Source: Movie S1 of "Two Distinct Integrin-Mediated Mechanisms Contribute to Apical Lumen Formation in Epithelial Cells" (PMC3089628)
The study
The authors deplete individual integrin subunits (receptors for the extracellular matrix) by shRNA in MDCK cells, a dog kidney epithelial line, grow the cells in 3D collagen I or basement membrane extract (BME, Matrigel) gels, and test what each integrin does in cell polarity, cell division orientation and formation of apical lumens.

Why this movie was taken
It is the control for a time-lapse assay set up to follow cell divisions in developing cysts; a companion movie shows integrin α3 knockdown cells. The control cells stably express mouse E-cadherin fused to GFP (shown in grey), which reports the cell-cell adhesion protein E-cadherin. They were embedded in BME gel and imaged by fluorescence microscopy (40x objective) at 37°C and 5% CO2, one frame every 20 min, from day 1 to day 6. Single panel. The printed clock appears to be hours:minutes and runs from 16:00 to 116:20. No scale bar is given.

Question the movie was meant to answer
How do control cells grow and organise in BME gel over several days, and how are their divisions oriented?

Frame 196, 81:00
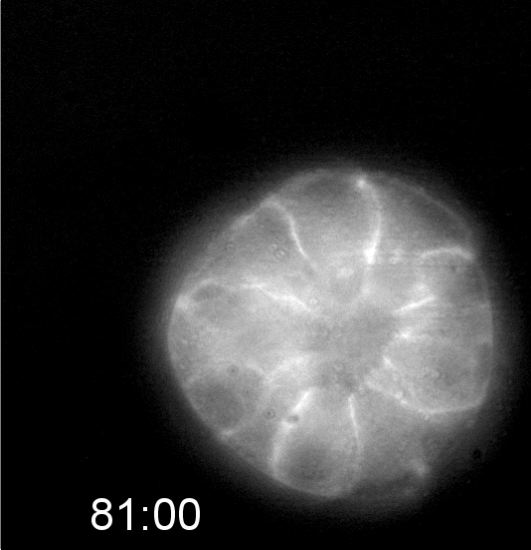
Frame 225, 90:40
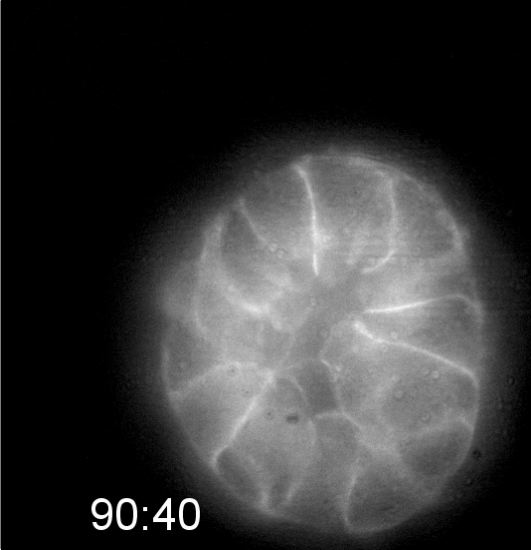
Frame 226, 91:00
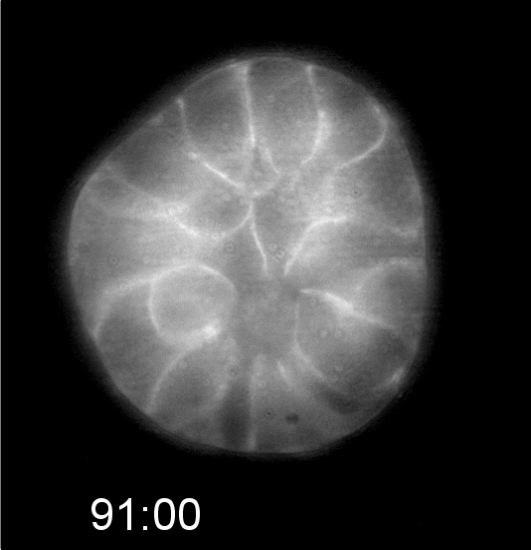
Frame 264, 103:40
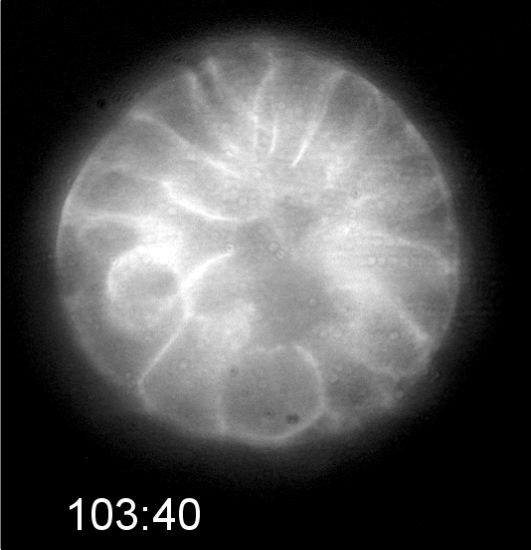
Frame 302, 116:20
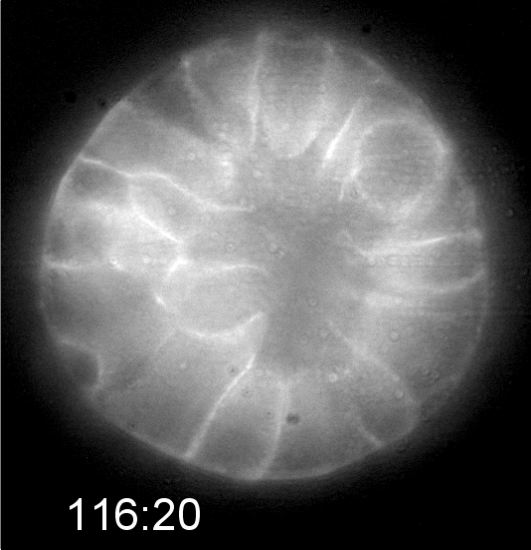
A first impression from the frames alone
A rounded inner cell recurs far longer than mitosis, and a small dark oval later lies in that region. Rounded, cadherin-outlined profiles occupy the inner layer of one flank at 91:00, 96:00, 103:40 and 107:40, with other profiles between them and the gel. At 104:40 a dim oval sits in a cadherin-rich frame, and at 110:20 and 113:20 a small dark oval is nearby. Rolling has nearly stopped, so rotation explains this poorly. MDCK mitosis takes about an hour, so one mitosis cannot explain the whole span. Speculative readings are a misplaced cell held in the stack and shrinking, a cell-in-cell event, or a small intercellular lumen. Several successive mitoses are also possible.

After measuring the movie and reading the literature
A long-lived second-row cell in a cyst wall
In one normal kidney-cell cyst, the "recurring" inner cell is at least three different cell profiles; one of them stayed behind the lumen-facing cell for about nine hours and then was lost from view, for a reason one flat fluorescence view cannot show.

What happened to B cannot be tested here: the movie is one widefield plane with cadherin only, so depth, death and lumen identity are unknown. Everything below concerns one inner profile in one flank of one cyst.

A normal MDCK cyst wall should be one cell thick, and the authors use this movie to show that control cells divide within that layer. The first reader asked whether a rounded inner cell stayed in one flank far too long for a mitosis, and whether a later dark oval was related.

Frame-by-frame viewing shows at least three profiles. A, at 91:00, borders the lumen and looks like an ordinary wall cell. B appears at 95:40 behind A, with other cells between it and the gel, and is followed to 105:00, 9 h 20 min. Another cell is round at 107:40, and C takes B's site at 108:00. The reader's alternative of several cells is thus largely right, but one of them does outlast mitosis. Six hand-picked mitoses are round for one frame; other profiles look round for about three, and an automatic ring search gives runs up to six frames, including interphase outlines. B's 28 intervals exceed all of these, and B is rarely circular.

B's radius holds at 37-41.5 px and falls to 28 px in one frame, then the outline is lost. This is not a whole-field refocus: sharpness and correlation elsewhere hold. Yet 9 of 76 steps at the same site change as much, so the loss is not exceptional, which weakens a death reading.

The dark oval follows C, not B, and narrows unevenly over about 7 h. A daughter or neighbour leaving the plane is favoured; a closing lumen is possible, although the core is brighter than the main lumen in 25 of 26 frames. Meanwhile this flank thickened: left exceeds right on 1 of 6 lines at 91:00 and on 6 of 6 at 116:20.

The best account, about 60%, is a two-tiered or tilted flank of ordinary cells. B's origin in a tilted division is possible but not shown. The text says control divisions are almost invariably in plane, while Fig 5B includes a minority of tilted ones and Fig 3C apoptotic luminal cells in about a third of control cysts. Fig S4 shows only earlier divisions of this movie. Related papers describe luminal cells, lumen fusion and mitotic entosis. The companion movie could not test it. This is an unreplicated case of known behaviours.

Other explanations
1. B died or was cleared within the wall: about 15%. For: one-frame contraction, loss of outline, diffuse bright material in the neighbour at 269-272, brightness ratio up from 1.15 to 1.31 at 268. Against: that ratio was higher earlier (1.46 at 258); loss not exceptional in correlation; no death marker; ring-like fragments partly fixed dust. Untested.
2. Oval is a small intercellular lumen that closes: about 20% for the oval. For: dark, cadherin-rimmed, narrows to a slit. Against: begins as the large rounded C; core brighter than the main lumen in 25 of 26 frames (haze uncorrected). Untested.
3. Oval is a daughter of C or a neighbour leaving the plane: about 65% for the oval. For: the 277-278 sequence. Against: daughters not resolved; C's mitosis is inferred from shape.
4. Cell-in-cell event: about 5%. For: B is ringed and then lost. Against: several neighbours and junctions touch B; no single host seen.
5. One cell in successive mitoses: under 3%. B is tracked continuously and is circular in few frames.
6. Global refocus: about 3%; sharpness and correlation elsewhere hold. A local depth change is not excluded and is part of the best account.

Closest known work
Nearest opened paper: PMC3089628 (text passages and figures). Same cells and movie; tilted control divisions and luminal apoptosis counted in fixed cysts. Left as new: one cell's nine-hour second-row stay, followed live, cause unknown.
PMC4303893 (passages): over 90% of control MDCKII cysts single-layered with clear lumens; knockdowns have dead or live luminal cells. Differs: control here, cell in the wall.
PMC3527519 (passages): luminal accumulation in 28% of HGF-treated shLuc MDCK cysts. Differs: luminal, HGF.
PMC12238380 (passages): several MDCK lumens fuse to one. Differs: lumens, not a slit in a wall.
PMC5505699 (passages): mitosis-driven entosis, inner cells often die. Differs: Cdc42 depletion or cancer lines, host shown.
PMC4696517 and PMC11075550: abstracts only; mitotic cells escaping and returning, and reintegration in fly tissue.

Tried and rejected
One recurring cell: rejected by tracking. Single mitosis: rejected for B. One-frame yardstick as a general rule: softened after the ring search and the 236-238 and 276-278 cases. B's loss as an exceptional event: not supported. Whole-field refocus: not supported. Ring-like fragments as debris: fixed dust. First dust correction failed outside the cyst, redone. Single-line wall measure replaced by six lines. Faint body near (125,310) at 278-282 as engulfed remnant: not separable from haze. S2 comparison: not possible.

